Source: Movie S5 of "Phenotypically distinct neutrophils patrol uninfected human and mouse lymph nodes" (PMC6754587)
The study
The authors use flow cytometry, confocal imaging and intravital two-photon microscopy to ask whether neutrophils are found in lymph nodes without infection or injury, and what they do there.

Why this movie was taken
It is part of the work on how neutrophils relate to lymph node vessels under unstimulated conditions. It is an intravital recording of a mouse popliteal lymph node, shown as a single 3D volume in a box. Green cells are GFP+ neutrophils; in this part of the study, GFP+ bone marrow neutrophils were injected intravenously into C57BL/6 mice, but the caption does not give the mouse or transfer details for this movie. Blue is most likely the labelled high endothelial venules (HEVs), the vessels named in the caption; the stain is not stated (the paper identifies HEVs by PNAd elsewhere). White arrows are added by the authors to mark chosen cells. Z stack 90 µm, scale bar 20 µm. The printed clock runs from 0 to 20 min; played at 3 frames per second.

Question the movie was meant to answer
Where are neutrophils relative to the HEVs in an unstimulated lymph node, and does this change over 20 min?

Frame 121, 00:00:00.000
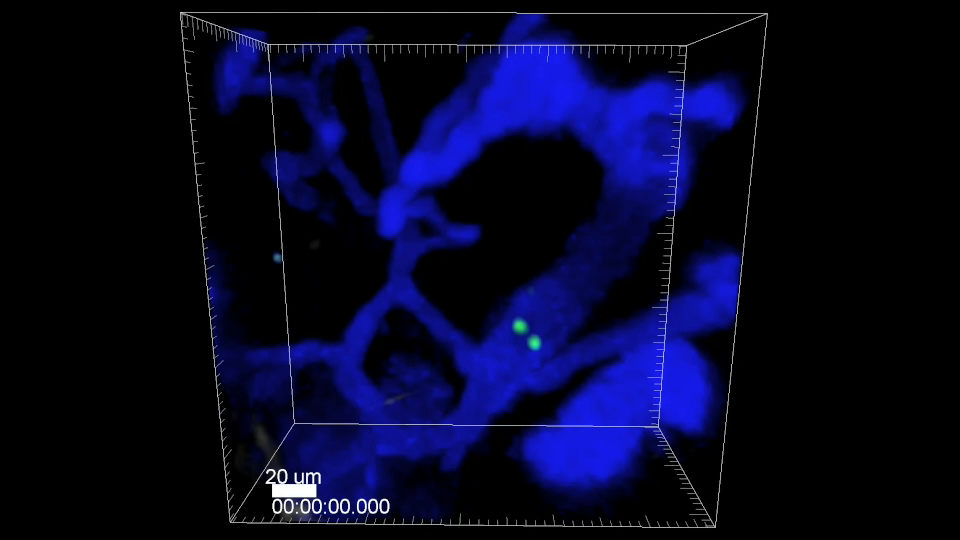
A lymph node draws its blood-borne leukocytes mainly through high endothelial venules, postcapillary vessels whose plump endothelial cells display PNAd. From other work, L-selectin on a passing leukocyte binds PNAd and lets it tether and roll; chemokine signals then activate integrins, so the cell arrests, crawls and may cross the wall into the parenchyma. Lymphocytes do this constantly. Neutrophils also carry L-selectin, but they were long thought to enter nodes in number mainly during infection or injury, so this recording asks whether they engage these vessels at rest.

The movie's opening card names the vessel label as Qtracker. Elsewhere this tracer is injected into the blood to show vessels (PMC3625565), so the signal most likely marks the blood space, not PNAd or the endothelium. Branches roughly 10 µm wide join trunks several times broader, as where capillaries drain into venules; only the broad ones are likely HEVs.

Neutrophils, seen by LysM-driven GFP, are sparse: two bright cells sit almost touching, over one broad venule near a branch point. Both are compact and round, without the elongated shape of a crawling neutrophil, so they are probably arrested or only loosely attached. Because this is one view through a 90 µm volume and the wall is unlabelled, the cells could be in the lumen, within the wall, or just outside it. Whether they stay, crawl or leave will help separate these possibilities.

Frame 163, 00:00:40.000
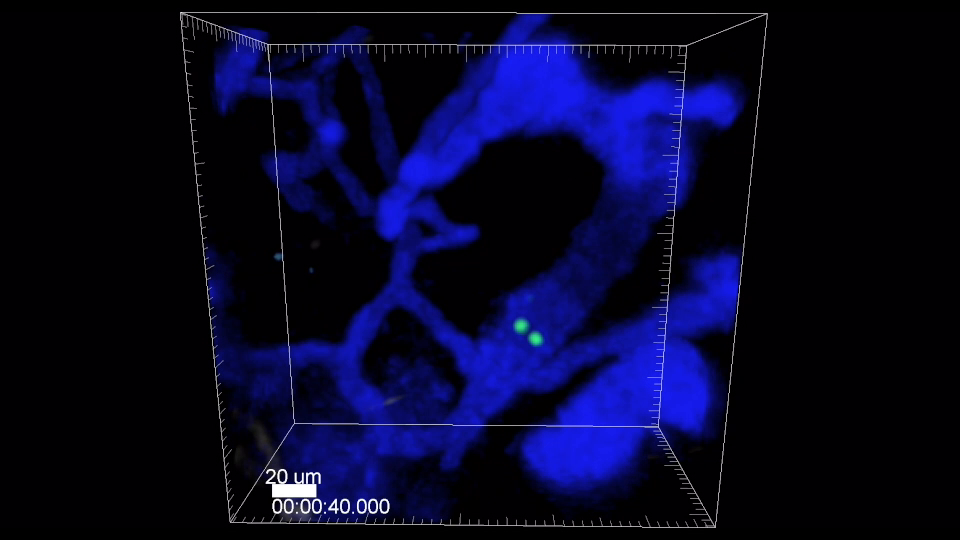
The two GFP+ neutrophils are held in place on the broad venule. Over 40 s both keep their position near the branch point, their close pairing and their round shape; the cell nearer the branch point shifts by only 1-2 µm, little more than tissue or reconstruction jitter.

This argues against free flow or rolling. In other venules, rolling leukocytes cover micrometres to tens of micrometres each second, so a cell moving that way would have left this stretch of vessel. The looser attachment I allowed for earlier now looks less likely. If the cells are in the lumen, they are probably arrested on the endothelium by activated integrins such as LFA-1 or Mac-1 binding ICAM-1, though nothing here labels those molecules. Steady crawling at around 10 µm/min would have given several micrometres of displacement, and none is evident, although movement in depth would be hard to see.

Cells lodged in the wall or just outside it could be equally still, so their side of the endothelium remains unresolved.

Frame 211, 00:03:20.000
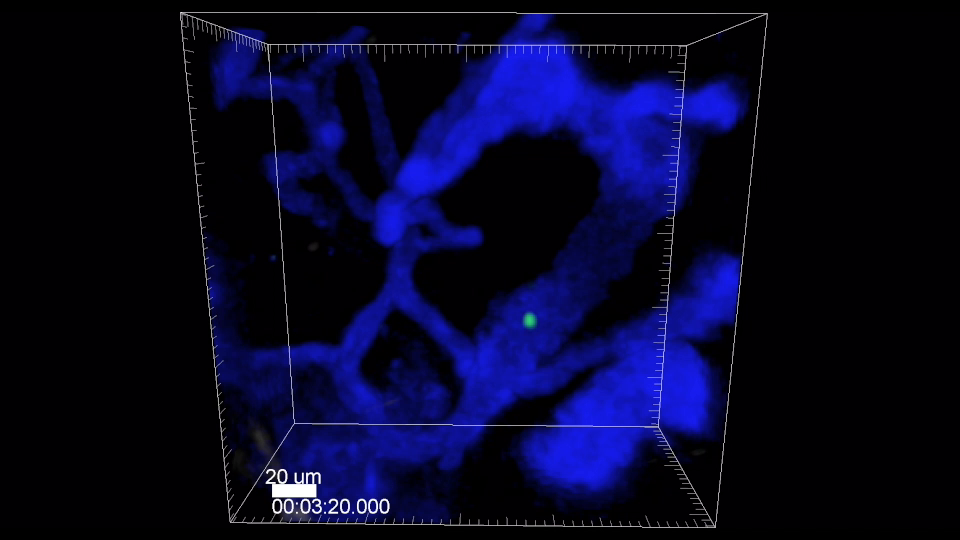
One neutrophil has left the adhesion site while its neighbour stays, so attachment here is individual and, for at least one cell, temporary. The pair persists until 2:00, with one cell dimmer by then; by 2:40 it is gone. Abrupt loss after at least two minutes of holding best fits an arrested cell in the lumen whose integrin bonds released, letting blood flow carry it off. Bleaching is unlikely, as the other neutrophil stays bright, but rapid movement in depth remains possible. A faint trace nearly 20 µm along the same venule at 2:40 could be the departing cell, though it is too weak to identify.

The remaining neutrophil, by continuity of position, has shifted about 4-5 µm along the venule, away from the junction, and looks slightly oval. At about 2 µm/min, this is probably slow crawling or shear-driven creep. My earlier reading of firm arrest therefore needs softening: the hold is reversible. No exit into the parenchyma is visible.

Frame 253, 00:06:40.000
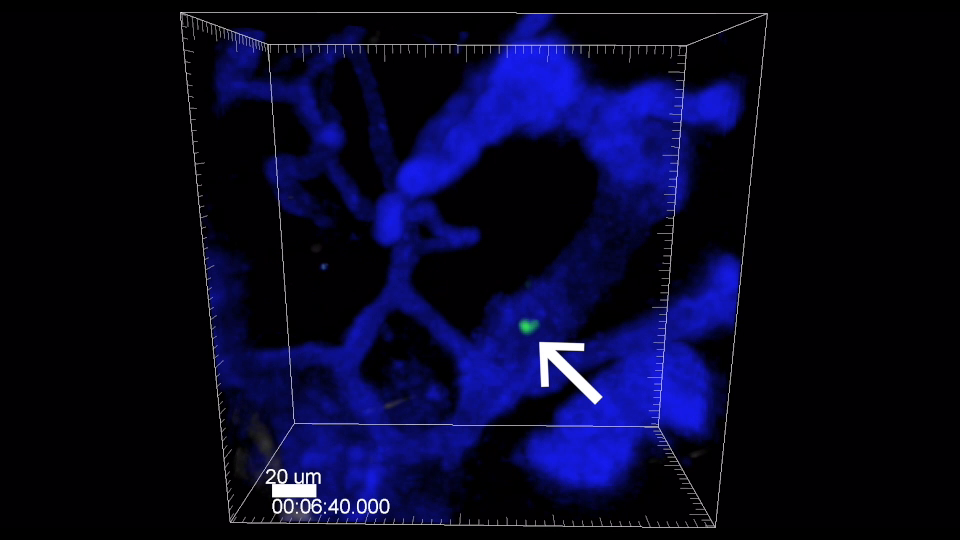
The remaining neutrophil stays engaged with the same short stretch of venule for the whole interval, then changes shape. Until 6:00 it is compact. It first drifts about 4 µm back toward the junction by 5:20, then barely moves. That partly undoes its earlier shift, so shear-driven creep, which should run one way with the flow, now looks less likely than slow probing or small tissue movement.

By 6:40 the cell has two unequal lobes, although its full length grows only slightly, from about 8 to 9 µm. Probably actin polymerisation is pushing out a small protrusion while adhesion holds the main body. A second neutrophil arriving alongside could look similar. A cell squeezing through the endothelium can also become dumbbell-shaped, but the whole signal still overlies the vessel, so crossing is not shown.

A very faint GFP spot at the venule's margin, about 13 µm from the cell, has kept its place since 0:00. It is separate from the brief trace at 2:40, and its fixed position suggests debris or a cell fragment rather than a neutrophil in flow.

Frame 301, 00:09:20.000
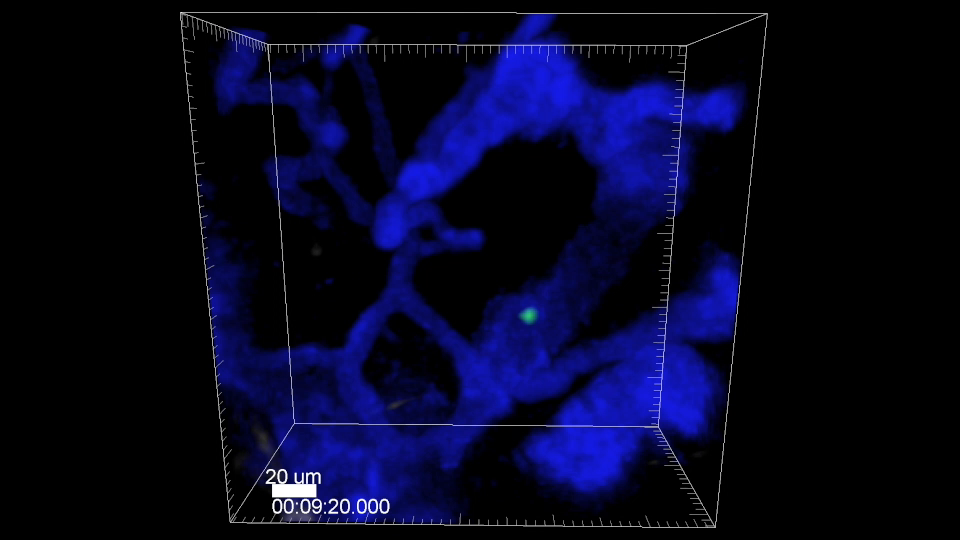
The neutrophil goes through one cycle of protrusion and rounding, moving only a few micrometres and staying with its stretch of venule. The two lobes become one elongated body at 7:20, which is narrow and slightly curved at 8:00, then compact and nearly round by 9:20. That sequence supports a single cell changing shape over a second arrival, though brief overlap of two cells is not excluded.

Most of its roughly 5 µm displacement, away from the junction, comes between 7:20 and 8:40, alongside the elongation, and nearby branches do not shift the same way. This is probably active, actin-driven crawling with adhesion and rear retraction, at about 2-3 µm/min. Having gone away, back and away again, the cell looks more like one probing the endothelium than one migrating in a fixed direction.

GFP dims, then recovers. Because the visible vessel outline also changes slightly, a shift in depth or drift could explain this. The cell still overlies the vessel, so no exit into the parenchyma is shown.

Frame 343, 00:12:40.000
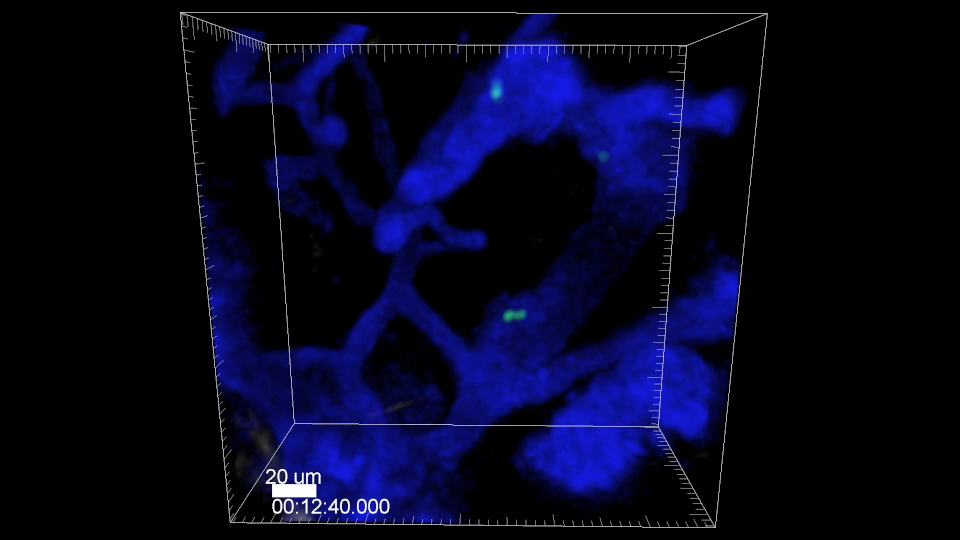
Neutrophil contact with these venules is being renewed, while the original cell begins a second cycle of protrusion. A dim GFP+ neutrophil is present by 12:00 on a distant part of the broad venule network and is still there at 12:40, shifted by only about 2 µm. A brighter, elongated one appears on another wide trunk between 12:00 and 12:40. Neither was seen approaching through the tissue, so both probably came from the blood and were caught by the endothelium. Only the dim cell has persisted long enough to suggest arrest, and entry from another depth remains possible.

The original neutrophil moves about 6 µm toward the venule's side at roughly 2 µm/min. It elongates, extends a small lobe by 12:00, then becomes a dumbbell about 10 µm long with more equal lobes. Cell contents are probably flowing into the leading lobe, as in crawling or squeezing through a tight gap. Two touching cells are less likely, given the gradual elongation. The cell still overlies the venule, so no crossing is shown.

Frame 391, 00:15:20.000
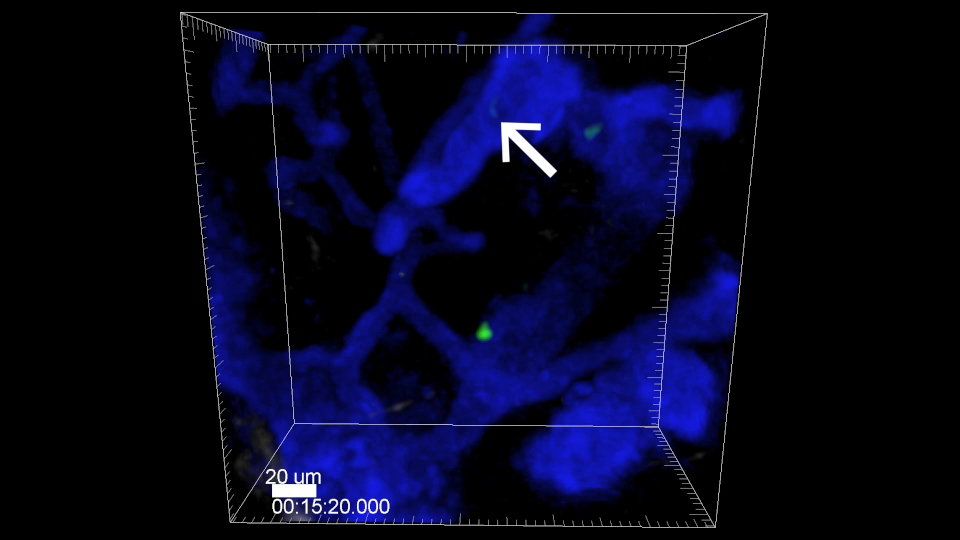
The neutrophils have shifted from holding to crawling, and one may be entering or passing behind the vessel wall. The original cell covers about 16 µm at a steady 6 µm/min toward the venule's side, near where the thin branch joins. It stays elongated along its path, then gathers into a bright teardrop at the edge of the labelled vessel. This directed run, probably driven by actin at the front and rear retraction, means my "probing" description no longer fits this phase. Its edge position could mean it is entering the wall, but projection cannot show crossing.

The dim neutrophil also crawls, about 13 µm at roughly 5 µm/min, while staying on the venule.

The cell on the other wide trunk persists too, so it was probably adherent rather than passing. Its GFP fades stepwise to a thin curved streak, about 8 µm away, which the authors' arrow marks. Flattening or squeezing within the wall is possible; so is movement behind the labelled vessel, which would mask it.

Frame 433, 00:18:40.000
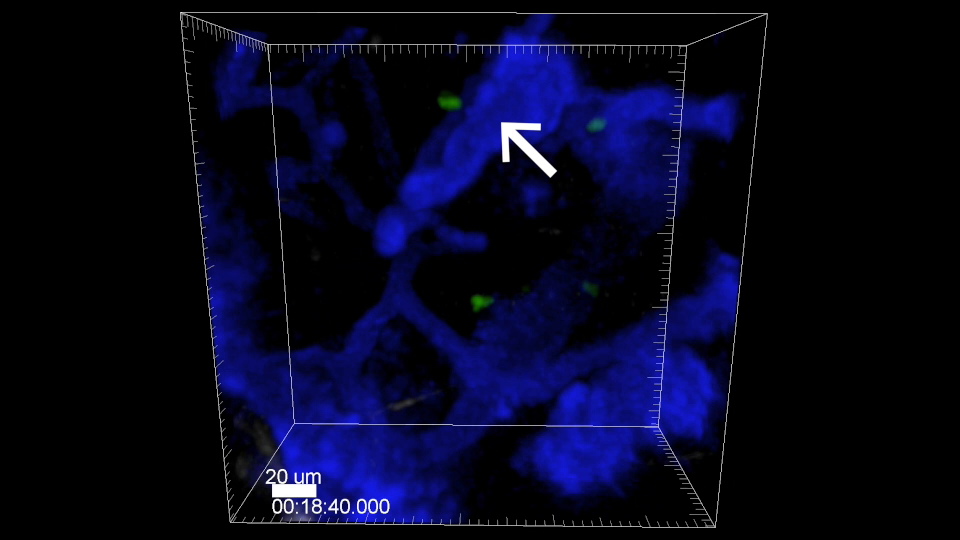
Two neutrophils now appear to be leaving their venules, although nobody has deliberately stimulated this node. The arrowed cell stays a thin streak until 16:00, brightens and becomes two-lobed with a waist by 17:20, reaches the edge of the Qtracker-filled space at 18:00, and lies almost wholly beyond it by 18:40. It covers about 20 µm, nearly half in the last 40 s. This fits transmigration: the cell squeezes through the wall, then re-expands and speeds up. But the trunk's label margin has drawn back several micrometres since 0:00, and this position still falls inside the first outline, so the cell could be in the unlabelled wall or have emerged from behind the vessel.

The original neutrophil first slows to about 3-4 µm/min along the venule's margin until 17:20. At 18:00 it narrows, with its inner half over the tracer and its outer half off it. By 18:40 its body bulges outside the first outline while a thin extension still overlaps the vessel, probably a trailing uropod. That strengthens the wall-entry reading. In popliteal node HEVs, lymphocytes crawl between endothelium and the reticular sheath before leaving (PMC9715433); this slow stretch could be similar.

Recruitment also continues: another neutrophil appears over a faded part of the venule by 16:40, probably caught from blood, then crawls about 7 µm and dims. The previously crawling dim cell has almost stopped on its venule.

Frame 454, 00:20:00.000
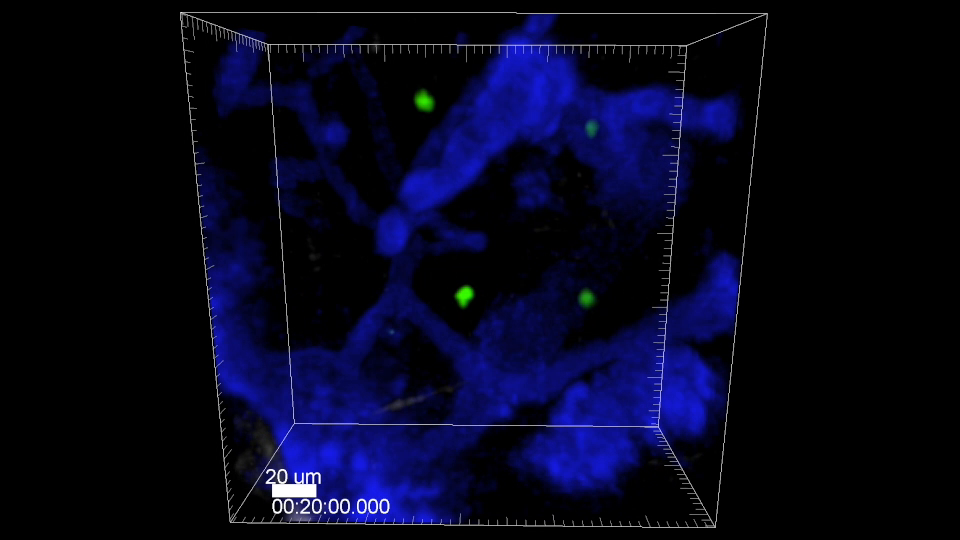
The two neutrophils leaving the venules are now clear of the Qtracker-filled blood space, and both probably reach the parenchyma. The arrowed cell travels another 12 µm away at a steady 9 µm/min, ending compact and bright. The original cell loses the thin extension that had still touched the vessel by 19:20, becomes kidney-shaped, and ends about 8 µm farther on with one small protrusion. Its rear has probably detached, freeing it to migrate through the tissue.

Each cell ends with a gap of about 8 µm between itself and the present label, at a spot that held no tracer at 0:00, so fading of the label alone cannot explain its exit. The original cell is the stronger case, about 13 µm beyond the first outline; the arrowed cell is only about 6 µm beyond it, and HEV walls are thick and unlabelled here. Extravasation is the best reading, although a path in front of or behind the vessel remains possible in a projected volume.

The other two neutrophils have not followed: one barely moves on its venule, while the one that had dimmed brightens and rounds up after about 4-5 µm. A further bright cell sits on another venule at 19:20 only, probably a brief capture and release.

Over 20 min, then, this unstimulated node shows transient holding, crawling and probable exit side by side.

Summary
High endothelial venules are the main entry route from blood into a lymph node. From other work, a leukocyte is caught through L-selectin and PNAd, held by integrins, and then crawls to a crossing site; neutrophils are reported to enter resting nodes this way in an L-selectin-dependent manner (PMC7683517). Here, a few LysM-GFP+ neutrophils seem to go through the later steps without deliberate stimulation. At 0:00 two round neutrophils are held on one broad venule. One is gone by 2:40, probably released into flow. The other stays until about 12:00, moving back and forth by a few micrometres while it protrudes and rounds up. From 12:40 it runs about 16 µm to the venule's edge at 6 µm/min, slows along that edge until 17:20, then steps outward, trailing a thin extension that still touches the vessel at 18:40 and is lost by 19:20. A second neutrophil, first seen by 12:40, thins to a streak at 15:20–16:00, re-expands, and passes beyond its venule's label by 18:40. Both continue away from their venules. Two others remain over venules at 20:00, one nearly still.

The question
The movie answers the question partly. Neutrophils in this unstimulated node first appear over the labelled vessels, and their position does change. At 0:00, 3:20 and 9:20 every clear neutrophil overlies a venule; at 15:20 one has reached the venule's edge and another is a streak on its trunk; at 20:00 two lie clear of the vessels and two still overlie them. The label is Qtracker, most likely a blood-space tracer, so being clear of it means being outside the blood. Extravasation is the best reading, supported by 18:00–20:00. The tracer fades through the recording, more in the original cell's venule than elsewhere, but both end positions held no tracer at the start. The case is stronger for the original cell, about 13 µm beyond the first outline, than for the arrowed one, about 6 µm beyond. The movie does not prove it, because neither endothelium nor basement membrane is marked, and the volume is projected. A few cells in one node cannot give a rate.

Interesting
First, the original neutrophil speeds up from about 2–3 to 6 µm/min, then slows to 3–4 µm/min along the venule's edge for two minutes before stepping out. In HEVs, lymphocytes crawl in a narrow channel between endothelium and reticular sheath and leave at shared hot spots (PMC9715433); neutrophils in inflamed vessels also use preferred exit sites (PMC6456621). A similar search could explain this. I have low to moderate confidence. Mapping many exits in 3D with endothelial and perivascular markers, with and without chemokine-receptor or integrin blockade, would test it.

Second, clear neutrophils rise from one at 9:20 to four at 20:00. This could be chance, or mild activation by surgery or laser exposure, which would weaken "unstimulated"; the same study's Movie S6 uses deliberate laser damage to recruit neutrophils into the node. I have low confidence in either. Longer recordings at lower laser power, and counts in nodes fixed without surgery, would separate them.

Third, GFP dims while each leaving cell is thin and brightens once it is clear of the vessel. Squeezing through the wall could do this, but so could overlying blood or a change in depth. I have moderate confidence in the change and low confidence in its cause. Optical sections with the blood tracer plus endothelial and basement membrane labels would decide.

